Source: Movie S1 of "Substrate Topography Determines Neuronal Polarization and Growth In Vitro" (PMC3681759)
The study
The authors culture embryonic hippocampal neurons on silicon chips carrying arrays of pillars 3 µm high, with different widths and spacings, coated with poly-L-lysine. They examine how neurons polarise and grow on these surfaces.

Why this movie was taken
It is the full time lapse of a fragment used in a figure on pillar dimensions and neurite growth. It shows a hippocampal neuron at 1 day in vitro (rat, according to the methods for this probe) expressing GFP-UtrCH, a probe for F-actin. The signal is displayed in a red-yellow-white scale, apparently brighter where signal is stronger; the pillars are grey. A vertical ridge separates two pillar beds: width 2.8 µm, spacing 1.6 µm on the left; width 2.8 µm, spacing 1.8 µm on the right. White arrows mark sites chosen by the authors for F-actin; the green arrow marks the position of a minor neurite. 90 s per frame, 60 frames (about 1.5 h); no printed clock. Scale bar 10 µm.

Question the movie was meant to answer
How is F-actin distributed in the neurites relative to the pillars over time, and how do the neurites behave on the pillar bed?

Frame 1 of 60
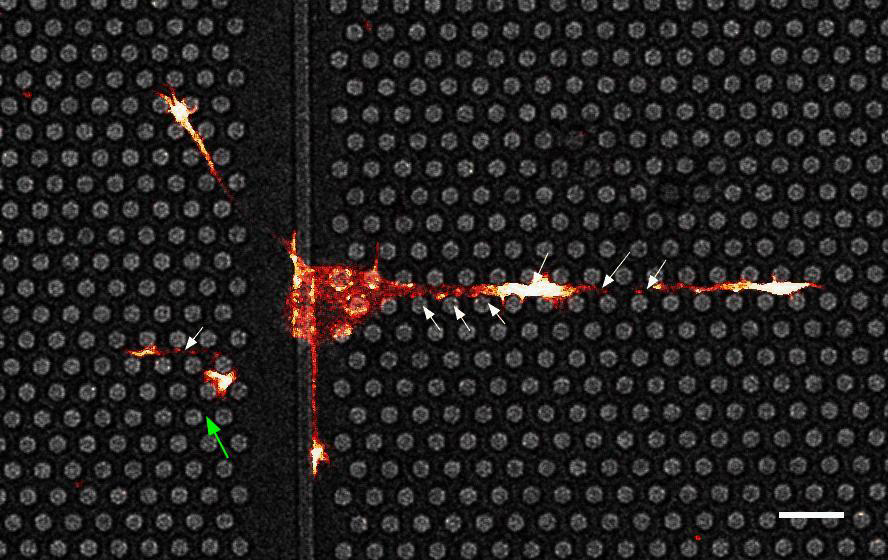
This is a young hippocampal neuron choosing where to grow. At one day in vitro such cells typically carry several minor neurites, one of which outgrows the others and becomes the axon. In growth cones, actin polymerises at the leading edge and flows rearward; adhesion to the substrate resists that flow and lets the tip advance, while microtubules consolidate the shaft behind. GFP-UtrCH binds filaments, so it reports where F-actin accumulates. The pillars offer poly-L-lysine-coated tops, sidewalls and gaps, and the experiment asks how actin and outgrowth follow them.

The neuron is already asymmetric. Its soma straddles the ridge, with F-actin concentrated around several pillars beneath it, probably where membrane presses against them. One neurite, roughly 65–70 µm long, runs straight in the channel between two pillar rows and is the likely axon, though no axonal marker confirms this. F-actin fills its tip and a second swelling midway, possibly an actin wave or branch site, while the shaft between holds weak, patchy signal beside the pillars. A shorter neurite follows the ridge to a compact, actin-rich growth cone. Across the gap, actin-rich tips, including the one near the green arrow, probably belong to minor neurites whose connecting shafts are too dim or out of focus to trace.

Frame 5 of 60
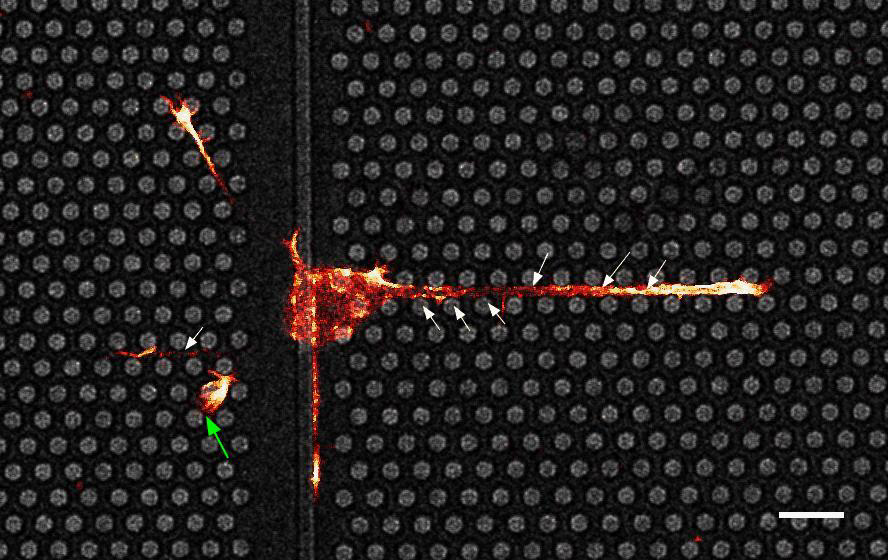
The neuron is sending an actin wave out along its likely axon, so the midway swelling is a travelling structure rather than a fixed branch site. The F-actin patch moves about 20 µm toward the tip in 4.5 min, roughly 4–5 µm/min, staying in its channel between pillars while signal behind it fades. Its shape fits a growth cone-like wave, probably driven by directional actin assembly and disassembly coupled to adhesion, although it outpaces the 2–3 µm/min averages reported for such waves (PMC4805541, PMC5741660). A few thin lateral protrusions slip between pillars along its path.

As the wave approaches, the tip first withdraws about 11–12 µm, then re-extends roughly 4 µm once the two actin pools merge. In other cultured hippocampal neurons the tip also retracts to meet an incoming wave, and blocking myosin II abolishes this (PMC5741660), so actomyosin pulling is a likely cause here; retraction also inflates the apparent merging.

The ridge neurite gains about 2–3 µm as its cone narrows, and the minor tip by the green arrow fans out. F-actin has also brightened at the axon's base, possibly the start of another wave.

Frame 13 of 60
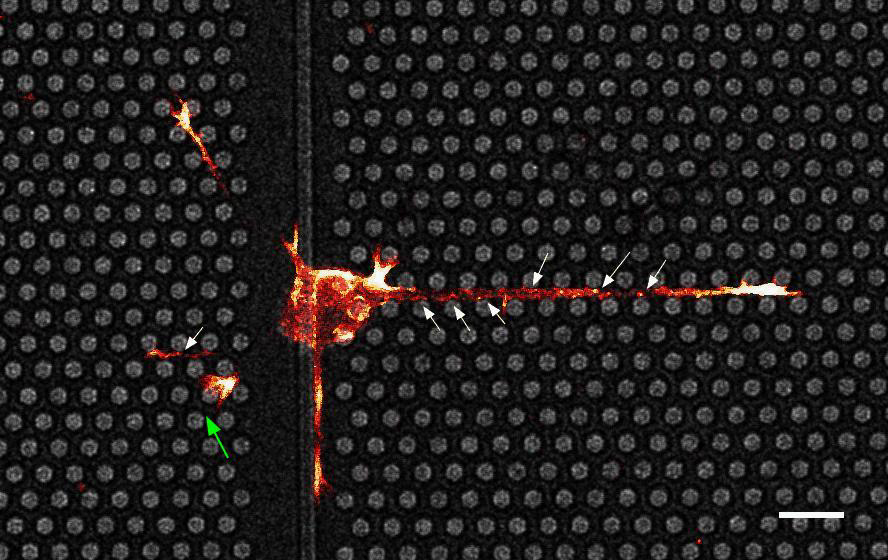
With the first wave's F-actin pooled at its tip, the likely axon regains lost ground: it advances about 11 µm in 9 min, overshooting its length before the pre-wave withdrawal by only about 3 µm. It then thins and pulls back roughly 6 µm in the last 3 min, ending shorter than it began. The wave is thus followed by a cycle of retraction and advance rather than lasting extension, probably because adhesion and microtubule consolidation lag behind. Work elsewhere disagrees on whether waves yield net growth (PMC4805541 for, PMC5741660 against).

The F-actin at the axon's base does launch outward, moving roughly 7–8 µm and pushing a protrusion between pillars, but it disperses within about 6 min and never reaches mid-shaft. F-actin then rebuilds at the base as spikes, so wave initiation alone does not guarantee propagation.

The minor neurites lose ground: the thin one shortens about 4–5 µm, and the tip by the green arrow narrows and draws slightly toward the soma. A faint shaft briefly links the soma to the upper isolated tip, supporting its assignment to this neuron. The ridge neurite barely lengthens, though its shaft gains F-actin.

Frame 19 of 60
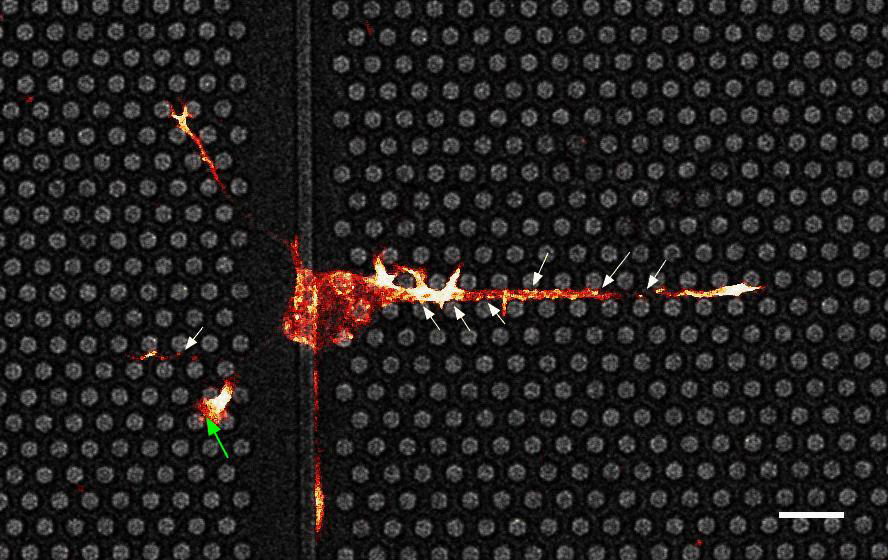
The neuron launches another actin wave into the likely axon, and it splits into a lingering body and a running front. The F-actin rebuilt at the base bursts into a broad, growth cone-like fan that jumps about 6 µm within 90 s, then creeps only 2–3 µm over the next 6 min while sending spikes between pillars, one curling around a pillar. Probably these lateral protrusions find adhesive sidewalls that hold the fan back. Meanwhile weaker F-actin runs ahead inside the shaft at roughly 5 µm/min, without spreading, and fills it to past the midpoint.

The axon tip, not yet reached, withdraws about 6 µm, mostly in the first half, then holds. A gap in F-actin still separates it from the running front.

The ridge neurite shows a similar sequence on a smaller scale: its mid-shaft F-actin fades as the cone brightens, and the tip then gains about 5 µm, so the shaft signal noted earlier was probably a small wave. The minor tip by the green arrow also re-extends roughly 2–3 µm. Growth is thus shifting among competing neurites.

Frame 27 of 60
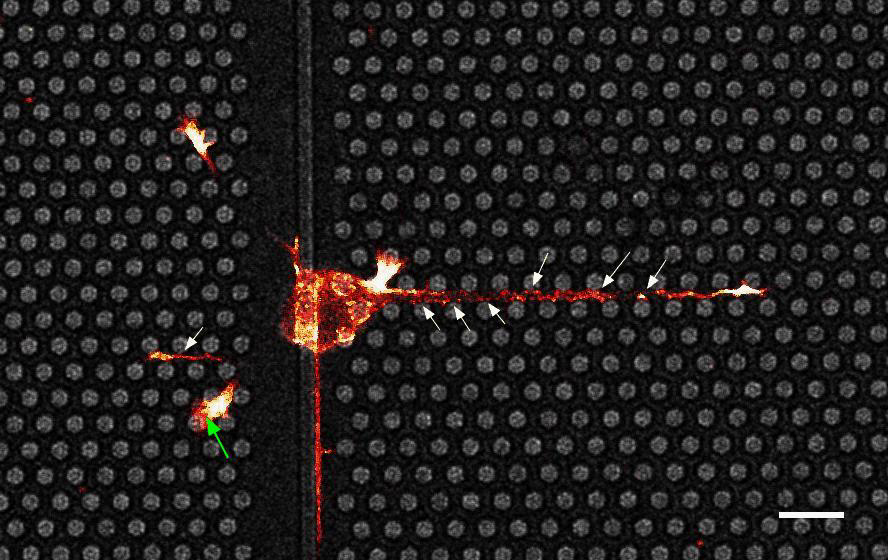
The axon's second wave loses its proximal body: the fan's F-actin and lateral spikes vanish from the proximal shaft within about 4.5–6 min, leaving only dotted signal beside the pillars. Its weak front may still have gone on, because faint F-actin bridges the gap in the distal shaft and the region just behind the tip brightens while the tip withdraws about 4 µm. The tip then regains that length within about 3–4 min. This looks like a dim version of retract-then-advance, although the hand-over through the faint stretch is too weak to be sure of.

At the axon's base, one side protrusion instead thickens into an actin-rich fan about 5 µm long, wedged between pillars and then nearly stationary. It may be a branch attempt or a wave that has lost its path.

In the upper neurite, F-actin leaves the soma and lights up the whole shaft, confirming that the tip belongs to this cell. The signal then concentrates distally, moving outward at roughly 4 µm/min, as the tip pulls back about 5 µm to meet it and begins to re-extend, as expected of another wave. The ridge neurite's cone loses its F-actin concentration after gaining about 2 µm, while the thin minor neurite shortens about 3 µm and holds.

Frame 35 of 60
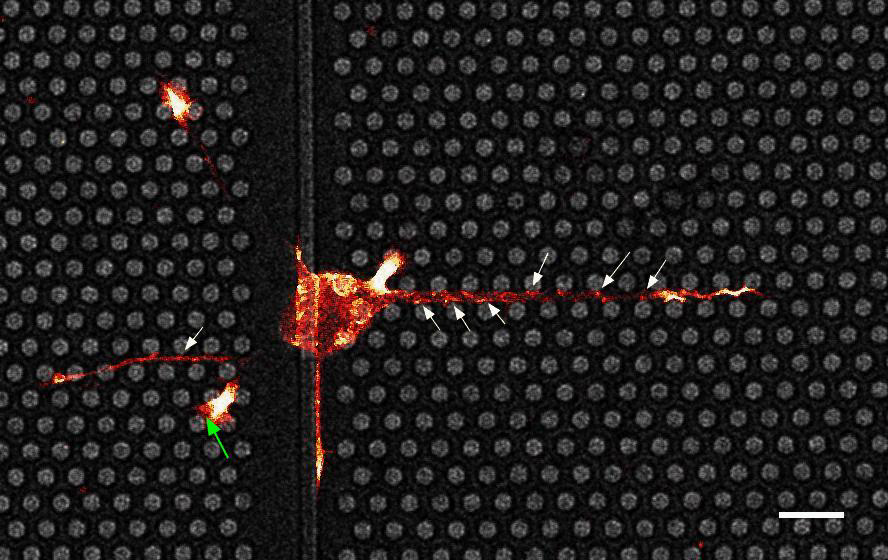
The competition now favours a minor neurite: the thin one surges about 16 µm, most of it in roughly 4.5 min, then stalls. F-actin flares at the soma edge facing it and faintly bridges the gap just before its shaft fills; it then concentrates at the advancing tip while the shaft dims, as expected of a wave launched by the soma. The neurite leaves its straight channel and slants across a pillar row, so the rows guide growth without confining it.

The ridge neurite creeps out about 4 µm with a thin, actin-poor tip, then withdraws about 11 µm over 9 min. F-actin builds distally only as it shortens, perhaps a wave whose arrival could precede regrowth. The upper neurite recovers about 6–7 µm with its actin-rich cone splayed among pillars, consistent with the wave it received.

The side protrusion at the axon's base extends roughly 4 µm, then shrinks back, so it has not become a stable branch. The likely axon hardly changes length, although F-actin gathers in a patch behind its tip by the end. No wave is seen approaching along the shaft, so this patch may assemble locally.

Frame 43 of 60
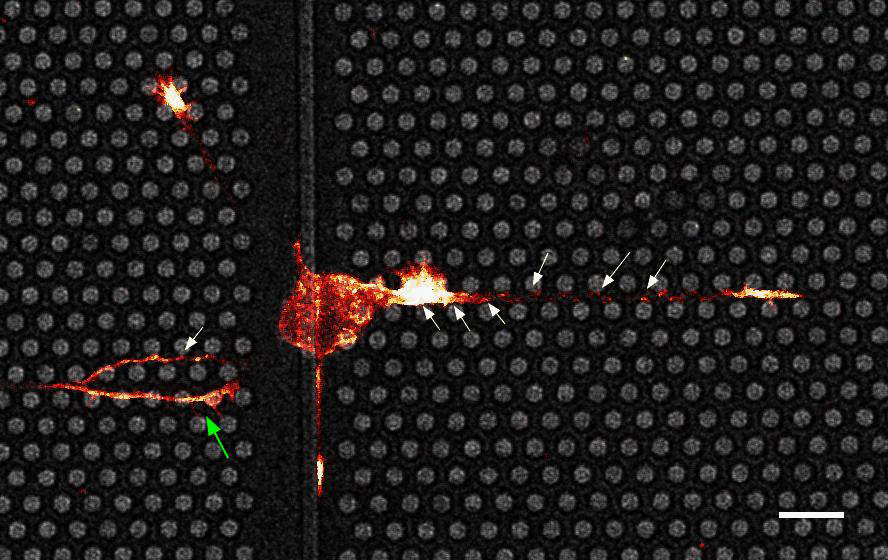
The minor neurite at the green arrow now surges in an actin-driven burst, and it takes a different route: rather than using a channel, it lies straight along a line of pillars, with about half its F-actin over the pillar faces. It probably bridges from top to top, though one focal view cannot exclude other heights. Its tip advances about 8–9 µm in the first 90 s and 10 µm in the next 3 min, leaving short side threads that end on pillars of the neighbouring row, probably adhesive anchors. It then converges on the thin neurite. One process continues past their junction and leaves the field; which neurite supplies it is unclear, and contact need not mean fusion.

The likely axon also gains: the patch behind its tip merges with it during a roughly 2–3 µm withdrawal, and the tip then advances about 9 µm, repeating the first wave's retract-then-grow sequence. On the way its cone briefly puts a lobe over one neighbouring pillar, then straightens.

The side protrusion at the axon's base stays put for about 9 min, then gives way to a broad F-actin fan that moves into the proximal shaft and spreads around pillars. This favours a stalled wave over a branch attempt. The ridge neurite's F-actin condenses at its cone, yet growth there is only 1–2 µm so far.

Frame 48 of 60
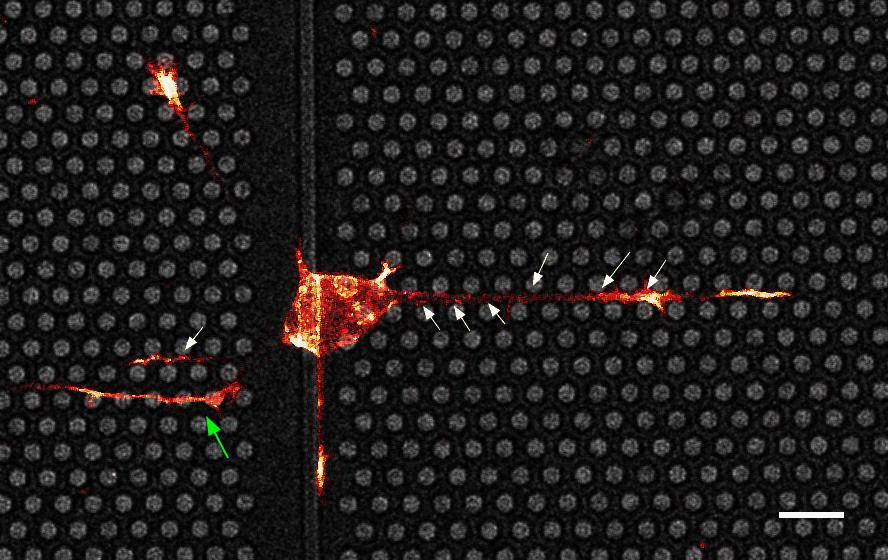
The likely axon carries this wave all the way into its distal half, so the stalled actin at its base did keep the capacity to propagate. The F-actin fan first splits into two prongs around a pillar and creeps about 4 µm in 90 s. Once condensed into the shaft it runs at about 5 µm/min, roughly 35 µm in all, dimming and leaving little F-actin behind. Release from lateral contacts probably allowed this speed, though stronger directional assembly could also explain it. A forked remnant stays hooked around a pillar, then draws back toward the soma. The axon tip withdraws only about 2 µm and has not yet received the wave.

The thin neurite detaches from its neighbour and retracts 7–8 µm, so they had not fused; the process leaving the field therefore belongs to the green-arrow neurite, which keeps its length. F-actin newly concentrates at the soma edge facing these neurites, possibly another wave forming. The ridge neurite holds still.

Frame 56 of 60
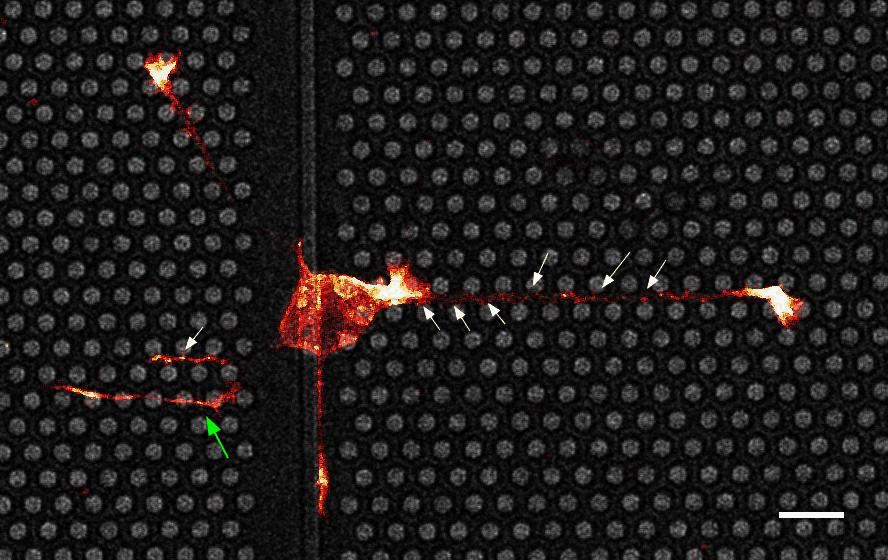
The likely axon receives its wave and at first spends the delivered actin on spreading its growth cone. The tip withdraws about 6 µm in 90 s as the two F-actin pools merge, regains that length over the next 3 min, then gains only about 2 µm more. Instead, the enlarged cone turns out of its channel: it spreads over the same neighbouring pillar it had touched before, then settles into the gap beyond it, pushing roughly 5 µm sideways. Adhesion to that pillar probably captures it there, diverting protrusion from forward growth. The shaft behind keeps only dotted F-actin.

At the axon's base, the remnant does not resorb: F-actin builds there into a broad fan, briefly sends signal several micrometres into the shaft, collapses and swells again, probably another wave struggling to leave.

The F-actin at the soma edge sends a faint strand across the gap within 90 s, and F-actin then gathers with spikes at the near end of the green-arrow neurite for about 6 min before fading. This suggests a wave that entered that neurite without driving growth: its distal end withdraws or loses detectable F-actin over at least 5 µm. The thin neurite shortens another 3 µm. The ridge neurite gains about 3 µm and the upper cone broadens while advancing slightly, so growth remains unsynchronised.

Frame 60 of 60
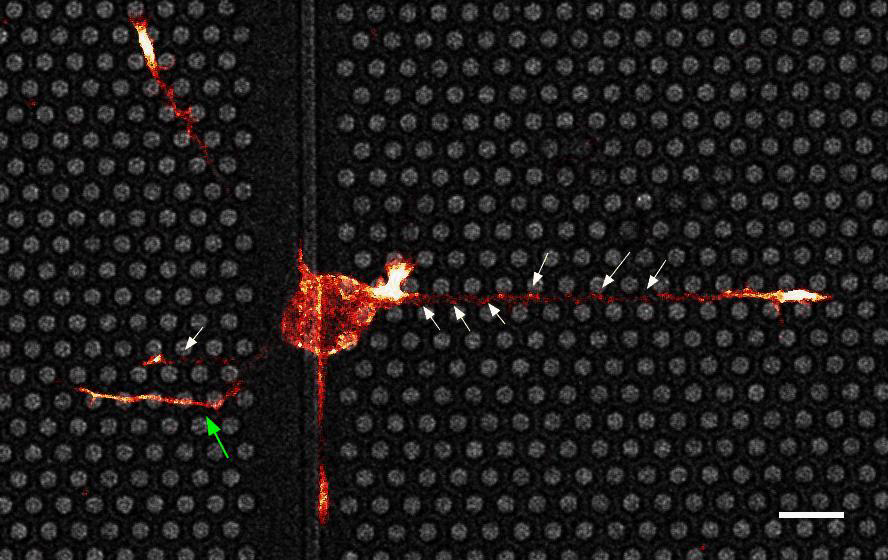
The likely axon abandons its sideways turn and grows forward again. Its lateral lobe collapses to a thread beside the pillar while F-actin concentrates into a narrow cone along the channel, and the tip advances steadily by about 3–4 µm in 6 min. Capture by the pillar, if it occurred, was therefore temporary, and the actin brought by the last wave probably supports forward growth after a delay.

At the axon's base, another wave fails to leave. The fan sends F-actin into the shaft, but loses that extension within the next 90 s, leaving a protrusion wedged between pillars. Probably assembly there persists without enough directional bias.

The upper neurite makes the same switch as the axon: its splayed cone narrows and gains about 6 µm. In the thin neurite, F-actin shifts to the tip with little elongation, while detectable F-actin in the green-arrow neurite, still lying along its line of pillars, shortens by about 4 µm. The ridge neurite gains about 1 µm. Growth thus remains pulsatile and uncoordinated, guided but not confined by pillars.

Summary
This young neuron grows by pulses: F-actin assembles in the soma and neurite bases, travels outward as growth cone-like waves at about 4–5 µm/min, and arrives with cycles of tip retraction and advance. The likely axon meets a wave at about 5 min after withdrawing 11–12 µm, advances by 15 min to about 3 µm beyond its starting length, then pulls back. Launches from its base vary: one disperses by 15 min; a second leaves its fan behind while a weak front runs past mid-shaft by 28 min and may reach the tip; a third leaves at about 62 min and reaches the tip by 72 min, followed by a sideways turn and then forward growth. Two later attempts fall back to the base. A patch arising behind the tip at 51 min, with no visible wave behind it, also precedes a 9 µm advance.

The other neurites pulse on their own schedules. The upper one receives a wave from the soma at about 33–39 min and then lengthens, the thin one surges about 16 µm by 47 min and later retracts, and the green-arrow one bursts out from about 51 min. Some tips advance while others withdraw, suggesting competition, although a shared limiting resource was not tested.

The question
F-actin concentrates in moving patches, tips and lateral spikes, while the shafts between keep weak, dotted signal beside pillars (frames 1, 13, 35, 60). Neurites use the bed in different ways. The axon and the straight part of the thin neurite stay in channels between rows, the thin one can slant across a row (frame 35), and the green-arrow neurite lies along a line of pillars with about half its F-actin over their faces (frames 43–60). Cones also spread over single pillars (frame 56) and pull free again (frame 60). The pillars therefore guide growth without fixing it.

The movie answers this partly. It shows distribution and dynamics well, but one focal view cannot firmly separate pillar tops, sidewalls and floor, and dim shafts vanish across the gap. With one cell and no flat control, it cannot isolate the effects of pillar spacing or show that contacts are adhesive.

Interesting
1. The likely axon ends only about 1 µm longer, whereas the upper neurite gains about 13 µm and the green-arrow neurite roughly 20 µm of detectable F-actin. Axon fate may still be unsettled. Published work disagrees on whether waves give net growth (PMC4805541 for, PMC5741660 against). Confidence is moderate, because dim F-actin can hide true tips; a membrane marker and later Tau-1 or ankyrin-G staining would test it.

2. Of five launches from the likely axon's base, one clearly reaches the tip, another perhaps does, and a side protrusion holding onto pillars recurs there (frames 13, 35, 48, 60). The base may gate waves, perhaps by lateral capture. The stalling is clear; the cause is a guess. Laser-cutting the protrusion, or comparing flat and weakly adhesive substrates, would test it.

3. One neurite takes a route over a pillar line while its neighbour, a row away, keeps mainly to a channel (frame 43). Its growth cone had first spread over pillars at the bed's edge, so the height at which a neurite enters may decide its route. The difference in path is clear; the reason is a guess. Three-dimensional imaging of membrane and F-actin as neurites enter the bed would test it.

